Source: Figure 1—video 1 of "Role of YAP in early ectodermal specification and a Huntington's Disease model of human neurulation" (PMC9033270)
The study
The authors grow neuruloids, self-organizing models of human neurulation, from human embryonic stem cells on circular micropatterns 500 µm in diameter. They test what the Hippo pathway effector YAP, a transcription coactivator, does as ectodermal lineages form, in wild-type cells and in cells with a Huntington's Disease mutation.

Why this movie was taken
It is the untreated wild-type recording; companion movies show neuruloids given the Lats-kinase inhibitor TRULI or carrying the mutation. RUES2 cells have both YAP copies tagged with GFP (green) and also express H2B-mCherry (red), which marks chromatin and so nuclei; overlap looks yellow. After 3 days of neural induction (SB431542 and LDN193189), LDN was removed and BMP4 added (SB431542 kept). Single panel: one quadrant of a colony, live, over the first 24 h after BMP4. The printed clock runs from 00:30 to 24:00, read as h:min, apparently in 30 min steps. No scale bar is visible in the supplied frames; the exact microscope used is not stated for this movie.

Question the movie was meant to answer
Do the level and location of YAP change after BMP4 is added, and if so when, where in the colony and in which part of the cells?

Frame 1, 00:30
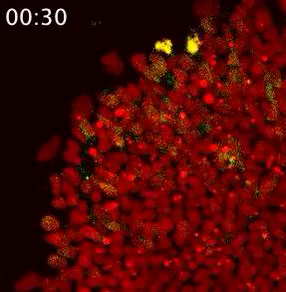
The colony is a sheet of human ectodermal progenitors, made neural by three days of dual SMAD inhibition and now exposed to BMP4 for about half an hour. In neuruloids, BMP4 is known to act most strongly at the colony edge, where cells go on to form neural crest, placode and epidermis while the centre stays neural. YAP can join TEAD factors in the nucleus to drive transcription; when Hippo signalling is active, as it often is in crowded epithelia, Lats kinases phosphorylate YAP, which is then held in the cytoplasm or degraded. Because both YAP copies carry GFP, the signal reports the endogenous protein, and the movie asks whether BMP4 changes its level or location.

At this point most cells hold little detectable YAP. H2B marks densely packed nuclei across the quadrant, more loosely spaced at the rim, while YAP-GFP is faint and patchy, seen in scattered cells mostly in the outer part of the colony. It overlaps some nuclei, including a few rounded ones at the rim, and elsewhere fills gaps between nuclei, so no consistent nuclear pool is evident. Small, intense H2B bodies are probably condensed chromatin of dying or dividing cells. The two saturated clumps at the margin are probably dead cells or debris, so I would not read them as YAP activation.

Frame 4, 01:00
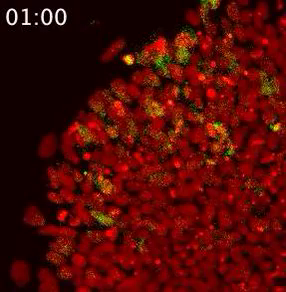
YAP-GFP is now somewhat stronger in scattered cells of the outer colony, while most cells deeper in the sheet remain low. Several cells at and just inside the rim carry a clear YAP signal over their H2B-marked nuclei, but other patches lie between nuclei, so the protein is not yet consistently nuclear. If the rise is real, half an hour is short for new transcription, translation and GFP maturation, so reduced YAP degradation or redistribution of existing protein is more likely. Loosely packed rim cells may also have weaker Hippo signalling, independently of BMP4. A small focus shift could contribute too, and one interval cannot separate these.

Rim cells have also changed position and shape, which fits a motile, loosely attached edge. The two saturated clumps are gone, with only a smaller bright body near the margin, which supports reading them as loose dead material.

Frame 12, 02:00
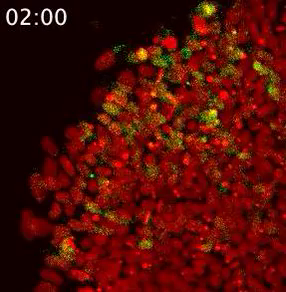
YAP shows in more cells of the outer colony by 02:00, but part of this modest gain may not be biological. From 01:00 to 02:00 YAP-GFP strengthens by roughly a fifth to a quarter both in the outer cells and in the YAP-poor deeper sheet, while H2B hardly changes, so a small change in how brightly GFP is imaged could produce much of it. Several neighbouring cells just inside the rim now carry grainy YAP-GFP over their H2B-marked nuclei, but other patches still sit where H2B is weak or absent, so nuclear entry is not general. Some loosely spaced edge cells remain YAP-poor, so low crowding alone does not raise YAP.

The progenitors probably keep dividing. At the lower rim one compact, YAP-poor H2B body at 01:00 is followed at 01:30 by two separated condensed bodies and a thin bar beside them, all lying in dark rounded spaces, and by 02:00 only ordinary nuclei remain there. That brief sequence fits one cell in anaphase and another in metaphase better than pyknotic fragments, although the daughters were not followed. Rim cells keep shifting position and shape.

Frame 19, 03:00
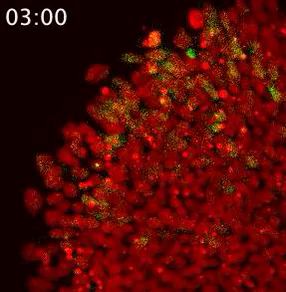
YAP-GFP weakens again by 02:30 and stays low at 03:00, but this dip probably says little about YAP turnover. The YAP-poor deeper sheet dims by about a third over the hour, at least as much proportionally as the outer cells, while H2B stays steady, so a change in the imaged GFP signal is likelier than Lats-driven degradation in the cells at the edge. The outer colony still carries more YAP than the centre throughout, so that regional difference is firmer than the ups and downs.

The remaining YAP is more even in a group just inside the rim, where grainy GFP overlies H2B-marked nuclei, though these faint, overlapping signals do not establish nuclear entry. One compact cell near the rim keeps intense YAP-GFP with almost no H2B; it may be dying or lie mostly outside the nuclear plane, so I would not count it as a BMP4 response.

Bar-like H2B figures disappear from some places and appear in others between half-hour steps, favouring brief metaphases over persistent pyknotic fragments. Rim cells continue to rearrange.

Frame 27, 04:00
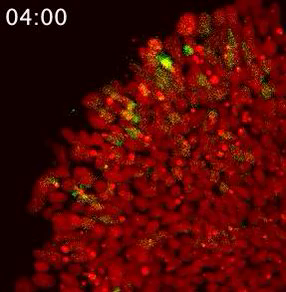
YAP still shows no colony-wide response four hours after BMP4. YAP-GFP strengthens at 03:30 and falls at 04:00, but the outer cells and the YAP-poor centre rise and fall together while H2B does not, which points to the imaged GFP signal rather than to unstable YAP levels. Outer cells remain two to three times brighter than the deeper progenitors at each step, so the regional pattern itself has not changed.

The strongest YAP is now in a few compact bodies near the rim. A narrow, intense streak between rim cells at 03:30 is gone by 04:00, when a different bright patch, only partly over H2B, has appeared elsewhere. Such rapid turnover suggests squeezed or dying cells, or cells crossing the focal plane, rather than nuclear YAP activation. The H2B-poor compact cell noted earlier persists, so it is at least not a momentary artefact.

Some separated rim cells are no longer distinct and the edge looks more continuous, with many outer cells pointing their long axes toward the colony centre. The separated cells probably rejoined neighbours, though detachment is possible. Renewed contact could favour Hippo signalling, but that link is a guess.

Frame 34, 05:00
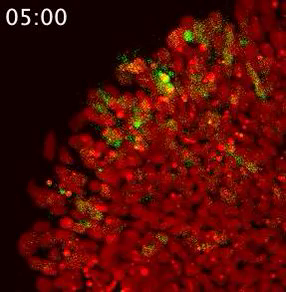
YAP-GFP recovers at 04:30 and 05:00, but only to the level already reached at 02:00 and 03:30, so this is not yet a new accumulation. The deeper sheet brightens by a similar or larger proportion, and the most obvious change is local: one stretch of the rim and the cells just inside it hold several intense patches. Five hours after BMP4, the outer colony therefore differs from the centre without showing a clear response in time.

Part of this YAP is probably cytoplasmic: GFP patches sit beside H2B-marked nuclei and along the outer margin, while other cells carry it over H2B.

The bright patch from 04:00 has persisted as a changing cluster of H2B-positive bodies with surrounding YAP, so I was too quick to put it down to rapid turnover; stressed or dying cells remain possible.

The rim has loosened again, with a separate elongated cell and a group arranged around a gap, so its contacts are still being remodelled.

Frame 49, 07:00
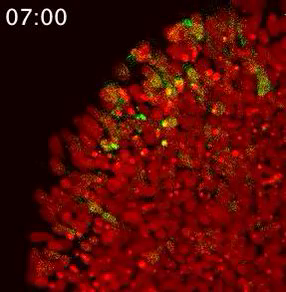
YAP holds a plateau rather than rising: from 05:00 to 07:00 the outer colony stays within the range it has occupied since about 02:00, and the deeper progenitors stay low. The same stretch of rim and the cells just inside it carry YAP-GFP at every half-hour step, though the pattern shifts from cell to cell. The stable difference between edge and centre could reflect looser packing or a state set before BMP4 as well as BMP4 itself.

YAP's location is still mixed. Around 06:00 and 06:30 some rim cells hold broad GFP patches beside H2B, and YAP overlaps H2B less than at other times; the overlap recovers by 07:00. One elongated cell farther inside has become broader, with grainy YAP over an area of ordinary H2B signal by 07:00. That could be nuclear YAP in one cell, but is not general nuclear entry.

The bright cluster has broken into smaller bodies beside a diffuse YAP-positive area, and small compact bodies positive for both markers lie nearby, probably dying cells. The gap among the rim cells has closed and the separate elongated cell now sits against the edge, so contacts are probably re-forming.

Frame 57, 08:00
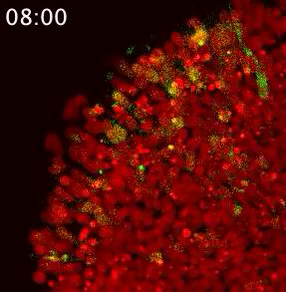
YAP level does not change over this hour: by 08:00 the outer colony is about as bright as at 07:00 and no brighter than in the first few hours, while more of its YAP now lies over H2B in a few rim cells. One cell just inside the rim carries grainy YAP-GFP across a rounded, H2B-positive area by 08:00, the shape expected of a nucleus, and a rim cell whose strongest YAP sat beside H2B at 07:00 now shows both markers together. These are candidates for nuclear YAP, although overlapping cells or mitotic rounding could look similar. Several neighbours stay YAP-poor, so any release from Hippo control is cell by cell.

The elongated inner cell I suggested might have nuclear YAP now argues against it: its body has narrowed, GFP is strong over much of it without matching H2B, and a thin YAP-positive, H2B-poor strand runs toward the rim. That fits cytoplasmic YAP in a stretched cell or process, though more than one cell may contribute. Between cells of the lower rim, a thin YAP-rich, H2B-poor strand also appears at 08:00. Weak YAP patches persist deeper in the sheet, but most progenitors there remain low.

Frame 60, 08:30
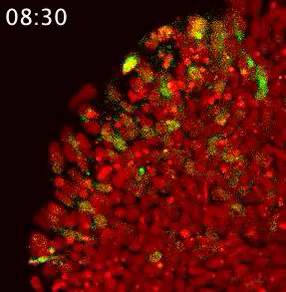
The colony edge loosens again over this half hour as YAP-GFP steps up. The step is about a third in both the outer cells and the YAP-poor deeper sheet, with H2B unchanged, so much of it is probably imaging; only the lower rim gains clearly more than the rest. There, the thin YAP-rich, H2B-poor strand between rim cells has become intense, as a squeezed cell or process would. Gaps open between rim cells and around a small H2B-positive group, and several cells along the edge look more elongated, so contacts are being remodelled.

The evidence for nuclear YAP divides. The rounded candidate just inside the rim is now a narrower, slanted body, if it is the same cell, which argues against a stable, YAP-filled nucleus. Nearby, a patch that carried both markers is now mostly YAP-GFP beside strong H2B, fitting cytoplasmic YAP or neighbours sliding past each other. Across the outer colony as a whole, however, YAP overlaps H2B at least as well as it did at 08:00.

A compact body intense for both markers has appeared at the edge. Its sudden arrival suggests a rounded, probably dying cell, or one moving into the imaged plane, rather than BMP4-driven YAP activation.

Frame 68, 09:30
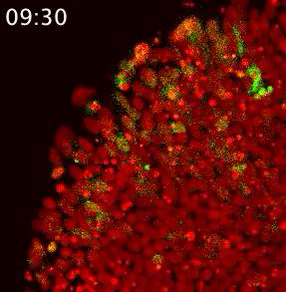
YAP still shows no colony-wide nuclear entry by 09:30: YAP-GFP overlaps H2B best at 09:00 and then slips back, and the brighter signal of 08:30 and 09:00 fades in outer and deeper cells alike. Most deeper progenitors remain low. The clearest changes are in individual YAP-rich cells, so they say more about cell shape and survival than about a shared BMP4 response.

The H2B-poor inner cell is still a smooth, narrow band at 09:00, then becomes lobed, with small YAP-rich beads at its inner end, by 09:30. That fits blebbing and fragmentation of a dying cell, although a retracting process could bead similarly. The strand at the lower rim likewise shortens and loses its brightness by 09:00, with a round YAP-positive body nearby. Intense YAP in such cells is a poor guide to Hippo state.

The compact body at the edge dims, and its markers separate until YAP lies between two H2B masses. Apoptotic breakup fits, but a cell finishing division, with cytoplasmic YAP between daughter chromatin, is now a real alternative to my dying-cell reading. Beside it, rim cells close the gap, and one rounds up with YAP over strong H2B, possibly nuclear or premitotic.

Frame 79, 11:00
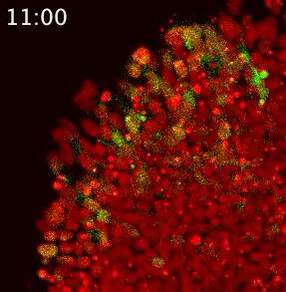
YAP is spreading through more of the outer colony by 11:00, especially along the upper rim and several cells inward, while the deeper sheet stays low. Broader grainy YAP-GFP over oval H2B areas, including one enlarged cell at the lower rim, gives more nuclear candidates than at 09:30. Yet YAP also fills H2B-poor gaps, so total protein is probably rising in both compartments. Ten to eleven hours is enough for new synthesis as well as slower degradation.

Several YAP-rich cells change shape. One stretched cell just inside the rim draws in its tail by 10:30, leaving small YAP-bright beads beside a compact body, as a retracting process might. The H2B-poor inner cell I called dying re-elongates at 10:00 as the beads separate, then bunches again by 11:00, so shape change with shedding now fits better than wholesale fragmentation.

The rim lies slightly farther in than at 09:30, but the deeper cells shift the same way by about as much, so much of this is movement of the whole sheet or field rather than compaction of the edge.

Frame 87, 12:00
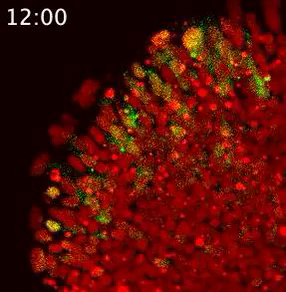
YAP-GFP stays higher in the outer colony than before 11:00, and the outer cells point their long axes toward the colony centre more strongly than an hour ago. By 12:00 several slender H2B-marked nuclei and YAP-positive cells stand roughly perpendicular to the rim, much as they did around 04:00, so this is a returning arrangement and not a new one; YAP-rich cells have leaned this way since early on. The lower rim has moved outward while the deeper cells hold still, which fits local spreading of the edge.

The strongest nuclear candidate so far is at the upper rim, where a cell becomes a large, rounded body by 11:30 and keeps YAP across its evenly H2B-filled area at 12:00. Uncondensed H2B argues against mitosis, but its YAP-rich neighbour and overlap in depth leave this unproven. Other radial cells hold YAP beside or around H2B, and some edge nuclei stay YAP-poor, so the response remains mixed.

YAP does not spread farther inward; weak patches deeper in the sheet thin out. Two compact bodies positive for both markers appear at the lower rim by 12:00, possibly rounded or dying cells. The H2B-poor inner cell lengthens and smooths again, supporting shape change over death.

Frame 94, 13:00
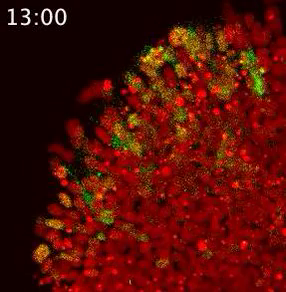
Three cells at the lower rim now give the clearest hint of nuclear YAP. By 13:00 the two compact bodies I called rounded or dying have become smooth ovals, with YAP-GFP spread across the same area as H2B, so living cells with nuclear YAP are now the better reading. A neighbour that was mainly H2B-positive at 12:00 has also gained grainy YAP over its nucleus. Slower degradation, nuclear entry or both could explain this. Nearby edge nuclei remain YAP-poor, so the response is still cell by cell.

At the upper rim, the large nuclear candidate loses its even overlap at 12:30, when YAP is stronger on one side and H2B on the other; two overlapping cells are likely. A bright YAP body appears beside H2B there, then gives way to a lobed cluster, perhaps a dividing or dying cell.

The rim's middle and lower stretches draw inward again while deeper cells barely shift, favouring edge remodelling over whole-colony drift. The deeper sheet stays low in YAP.

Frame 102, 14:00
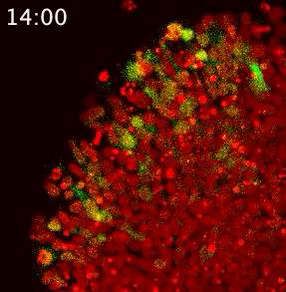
Cells at the rim are rounding up: one has probably entered mitosis and others are probably dying. At the lower rim, one of the three ovals keeps YAP over smooth H2B at 13:30, but by 14:00 its H2B forms a bright ring with a dark centre and YAP spreads in a thin halo around it. That fits condensed chromosomes seen end-on with YAP released into the cytoplasm, more than apoptosis, and it does not argue against nuclear YAP in the same cell before it rounded. A second oval shrinks to a compact body still carrying both markers.

Along the middle and upper rim, H2B arcs at 13:30 become clusters of small beads by 14:00, most likely apoptotic nuclei breaking up. A compact H2B body also sits free outside the edge, while a thin bar nearby resembles a metaphase plate.

Just inside the rim, several grainy YAP patches become rounder and brighter than their H2B. Higher YAP is possible, but rounding alone would concentrate it. Deeper progenitors stay low.

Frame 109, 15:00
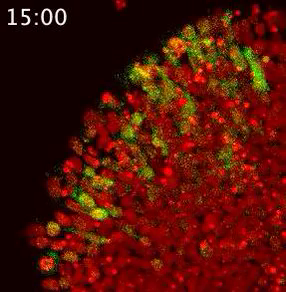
YAP keeps accumulating in the outer colony, now in more cells stretched toward the centre, while the deeper sheet stays low. Grainy YAP-GFP extends inward from the upper rim in oblique strands, and a newly distinct slender YAP-rich cell lies farther in. Along the middle-to-lower rim, neighbouring ovals carry YAP over H2B, good candidates for nuclear YAP, but H2B-poor strands show that cytoplasmic YAP is rising too.

Mitosis now best explains the haloed cell at the lower rim: by 14:30 its H2B forms a bar inside a rounded, YAP-filled cell, like a metaphase plate. Its chromatin looks rounder at 15:00, perhaps because the plate turned, and no separation is visible. YAP around the chromosomes therefore probably reflects loss of the nuclear envelope, not Hippo-driven export. The nearby compact body is again a smooth oval positive for both markers, which argues against death.

The beaded H2B cluster at the upper-middle rim becomes a horseshoe, then largely disappears, still consistent with apoptotic breakup.

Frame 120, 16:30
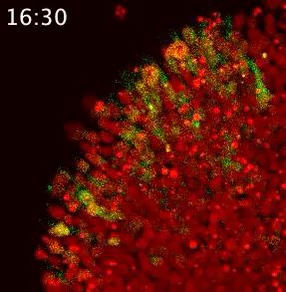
YAP stays high in the outer colony but shows no further gain by 16:30: several bright patches in the middle rim fade or spread into grainier signal, and the deeper sheet stays low. The centre dims at least as much in proportion while H2B holds steady, so this apparent pause is probably largely in the imaged signal and need not mean that accumulation stopped.

The best evidence for nuclear YAP is now persistence. A large rounded cell at the upper rim keeps YAP-GFP across its H2B area at every step, and a similar one becomes distinct beside it by 16:30. At the lower rim, a YAP-rich oval stretches toward the centre with both markers still overlapping. Its neighbours hold overlap in their bodies but extend an H2B-poor tail inward, so YAP remains partly cytoplasmic.

The mitotic figure at the lower rim is gone by 15:30, with YAP-positive nuclei nearby that may be daughters, although I see no chromatid separation. Clefts deepen between radial groups, while the H2B-poor inner cell thins and dims.

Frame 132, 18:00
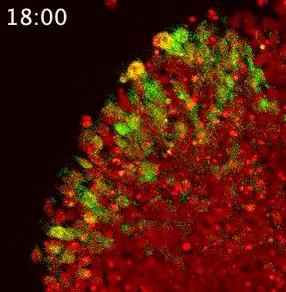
YAP accumulation resumes in the outer colony, so the pause at 16:30 was brief. YAP-GFP broadens into a band several cells deep by 17:00, holds at 17:30 and brightens again at 18:00, now most strongly behind the middle rim and in radially stretched cells near the upper rim, while most deeper progenitors stay low. New synthesis, slower degradation or both could explain this; the outer location fits BMP4 action but also lower crowding.

The strongest new patches at 18:00 are H2B-poor, including a body beside the upper rounded cell and smooth patches farther down, so part of the gain is probably cytoplasmic. Over the whole outer band, though, YAP overlaps H2B about as well as before, so both compartments probably gain together. Some slender cells still carry both markers, among them the lower-rim oval now elongated toward the centre.

The two rounded cells at the upper rim become compact, brighten for both markers and bulge from the edge, one with a small satellite body by 18:00. That one shows a small spot low in both YAP and H2B at 17:30 and 18:00, as a nucleolus would make, which favours YAP filling an intact nucleus. Rounding or early extrusion could still concentrate both signals.

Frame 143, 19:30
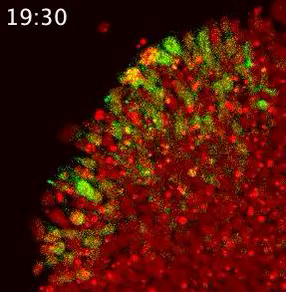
YAP accumulation levels off again after 18:00. The outer band stays several cells deep, but its strongest patches behind the middle rim break into small clumps by 19:00 and are mostly grainy by 19:30. YAP instead concentrates in single cells: one near the lower rim becomes a bright, smooth oval, and two compact YAP-rich bodies separate clearly beside the upper rounded cell.

These bodies are about nuclear in size but hold little H2B. I read such patches as cytoplasmic, perhaps too firmly: if those cells express little H2B-mCherry, the signal could be nuclear YAP. One has a dim centre at 18:30, so exclusion from a nucleus remains possible.

The two rounded rim cells have not been extruded. The upper one loses YAP relative to H2B, while the other breaks into a crescent and a darker H2B-positive part at 19:00, then looks rounded again, suggesting overlapping cells or early breakup. A cleft opens in the middle rim as the upper edge draws in. Most deeper progenitors remain YAP-poor.

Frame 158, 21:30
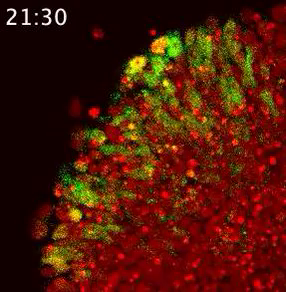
YAP accumulation picks up again after a dip at 20:00, and by 21:30 YAP-GFP fills broad, radially stretched cells behind the upper rim and several along the middle and lower rim. Many carry it over H2B, but YAP overlaps H2B no better than at 18:00 and the H2B-poor spaces brighten too, so the nuclear share does not appear to be rising; the total is. The deeper sheet stays mostly YAP-poor, keeping the response regional.

The upper YAP-rich, H2B-poor body stays nuclear in size and repeatedly shows a small dim centre. I suggested at 18:30 that such a centre could be an excluded nucleus; it looks too small for that, and a nucleolus inside a YAP-filled nucleus with little H2B-mCherry fits better, though unproven. The two rounded rim cells show similar small spots low in YAP. The second looks uneven until 21:00, then forms a smooth oval rich in both markers, weakening my early-breakup reading.

The bright oval near the lower rim spreads into a larger, grainier, stretched patch, so part of its dimming may be dilution. A strongly H2B-positive body beside the middle rim is now separated from it, perhaps shed or dying.

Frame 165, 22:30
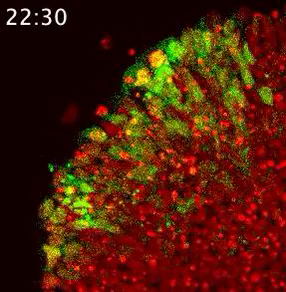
YAP keeps accumulating in the outer colony: by 22:30 YAP-GFP forms a more continuous band of radially stretched cells behind the upper rim. A few grainy patches appear farther in, but most deeper progenitors stay low, so the response is still regional.

The two rounded upper-rim cells again support nuclear YAP. Their ovals stay rich in both YAP and H2B, and fainter, H2B-poor YAP now fringes them, as expected if the nuclei hold more YAP than the surrounding cytoplasm, although the fringe could belong to neighbours. The H2B-poor body beside them loses its dim spot, leaving my nucleolus reading unsettled.

Near the lower rim, one broad YAP patch becomes several intense pieces by 22:30. Cell fragmentation is possible, but their straight-cut edges suggest movement during scanning. Farther inside the upper colony, a slender YAP-rich cell shortens into a compact, angular body.

The upper edge draws inward, and the H2B-positive body I thought might be shed moves with it, so it may still be attached.

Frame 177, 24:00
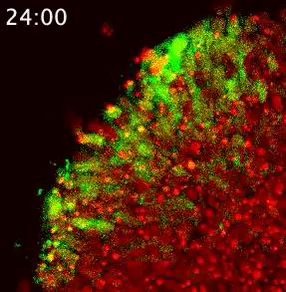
YAP reaches its highest level and broadest distribution by 24:00, after a dip at 23:00. Radially stretched cells behind the upper rim now form a nearly continuous YAP-GFP band, thinner and patchier lower down, while most deeper progenitors stay low. Over the day, the response is a late rise in the outer colony, where BMP4 is expected to act most strongly, though looser packing remains an alternative. Many cells carry YAP over H2B, but a few H2B-positive ovals within the band stay YAP-poor, so nuclear entry is not uniform.

The two rounded upper-rim cells again become weaker nuclear evidence: they crowd together by 23:30, lose YAP relative to H2B while H2B-poor YAP cups them, then turn lumpy with H2B beads at the edge. Apoptotic breakup or overlapping cells could explain this.

Near the lower rim, the intense YAP pieces fade to grainy patches by 23:00, with small YAP-positive beads among them and just outside the edge, so shedding or breakup of a cell remains possible there. The smooth, elongated YAP-rich cell seen beside them at 23:30 already lay below the pieces at 22:30, so it is a neighbour that brightened and not their product. Small beads carrying either or both markers farther down suggest dying cells.

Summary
The colony is a sheet of neurally induced human progenitors exposed to BMP4, which in neuruloids is known to act mainly at the edge. Hippo signalling normally limits YAP: Lats kinases phosphorylate it, holding it in the cytoplasm [PMC7100553] or favouring its degradation. At 00:30 most cells hold little detectable YAP-GFP, with weak patches mainly in the outer colony. After a small early increase, outer YAP shows no clear trend from about 02:00 to 10:30; its half-hourly ups and downs are shared by the YAP-poor centre, so many are probably imaging. From about 11:00 YAP climbs, with a strong gain at 17:00 to 18:00 and pauses near 16:30 and 19:30 to 20:00. By 24:00 the outer level is more than three times its plateau, forming a nearly continuous band behind the upper rim, patchier lower down. Deeper progenitors stay mostly YAP-poor, although their faint signal also about doubles. H2B stays fairly steady, so focus alone does not explain the rise. Slower degradation, new synthesis or both could drive it. Meanwhile rim cells remodel contacts, a few show figures that fit mitosis (01:30, and one from 14:00 to 15:00), and some edge cells probably die.

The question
The movie answers partly. YAP level clearly rises, late and regionally: compare the similar outer signal at 02:00, 05:00 and 08:00 with 11:00, 18:00 and especially 24:00. The gain is in the outer colony; the middle rim leads around 18:00 and the upper rim by 24:00. Subcellular location is less certain. YAP overlaps H2B in many cells from early on, and some hold it across a nucleus-shaped area (12:00, 13:00, 17:30), so nuclear YAP is likely in some. The overlap does not increase as YAP accumulates, and H2B-poor spaces brighten too, so I find no evidence of a growing nuclear share or synchronous nuclear entry. In the companion movie with Lats kinases inhibited by TRULI, YAP overlaps H2B more closely throughout. Overlap in depth and image compression blur the distinction. Without a BMP4-free control, the movie cannot separate BMP4 from time, crowding or edge position.

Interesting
YAP-rich outer cells tend to point toward the colony centre from the first hours, long before YAP climbs, and the alignment of outer nuclei waxes and wanes (clearest near 04:00 and 12:00). Alignment therefore does not simply follow YAP; a permissive role for shape or tension is a guess. Inhibiting myosin, or separately depleting YAP, while tracking both would test this.

Some H2B-positive ovals remain YAP-poor inside the 24:00 band. This could mark different fates or cell-cycle stages, though cells at another depth could mimic it; my confidence is moderate. Tracking cells in 3D, then staining for YAP and fate markers, would distinguish these.

A YAP-rich, H2B-poor cell in the upper colony stays in nearly the same place from about 05:30 to 18:00, repeatedly stretching and bunching, and sheds or retracts beads around 09:30 to 11:00, well before the band fills in. It may be an early responder, a stressed cell or one that has silenced H2B-mCherry. Its identity over time is only moderately certain. A far-red DNA dye, a membrane label and a caspase reporter would help.

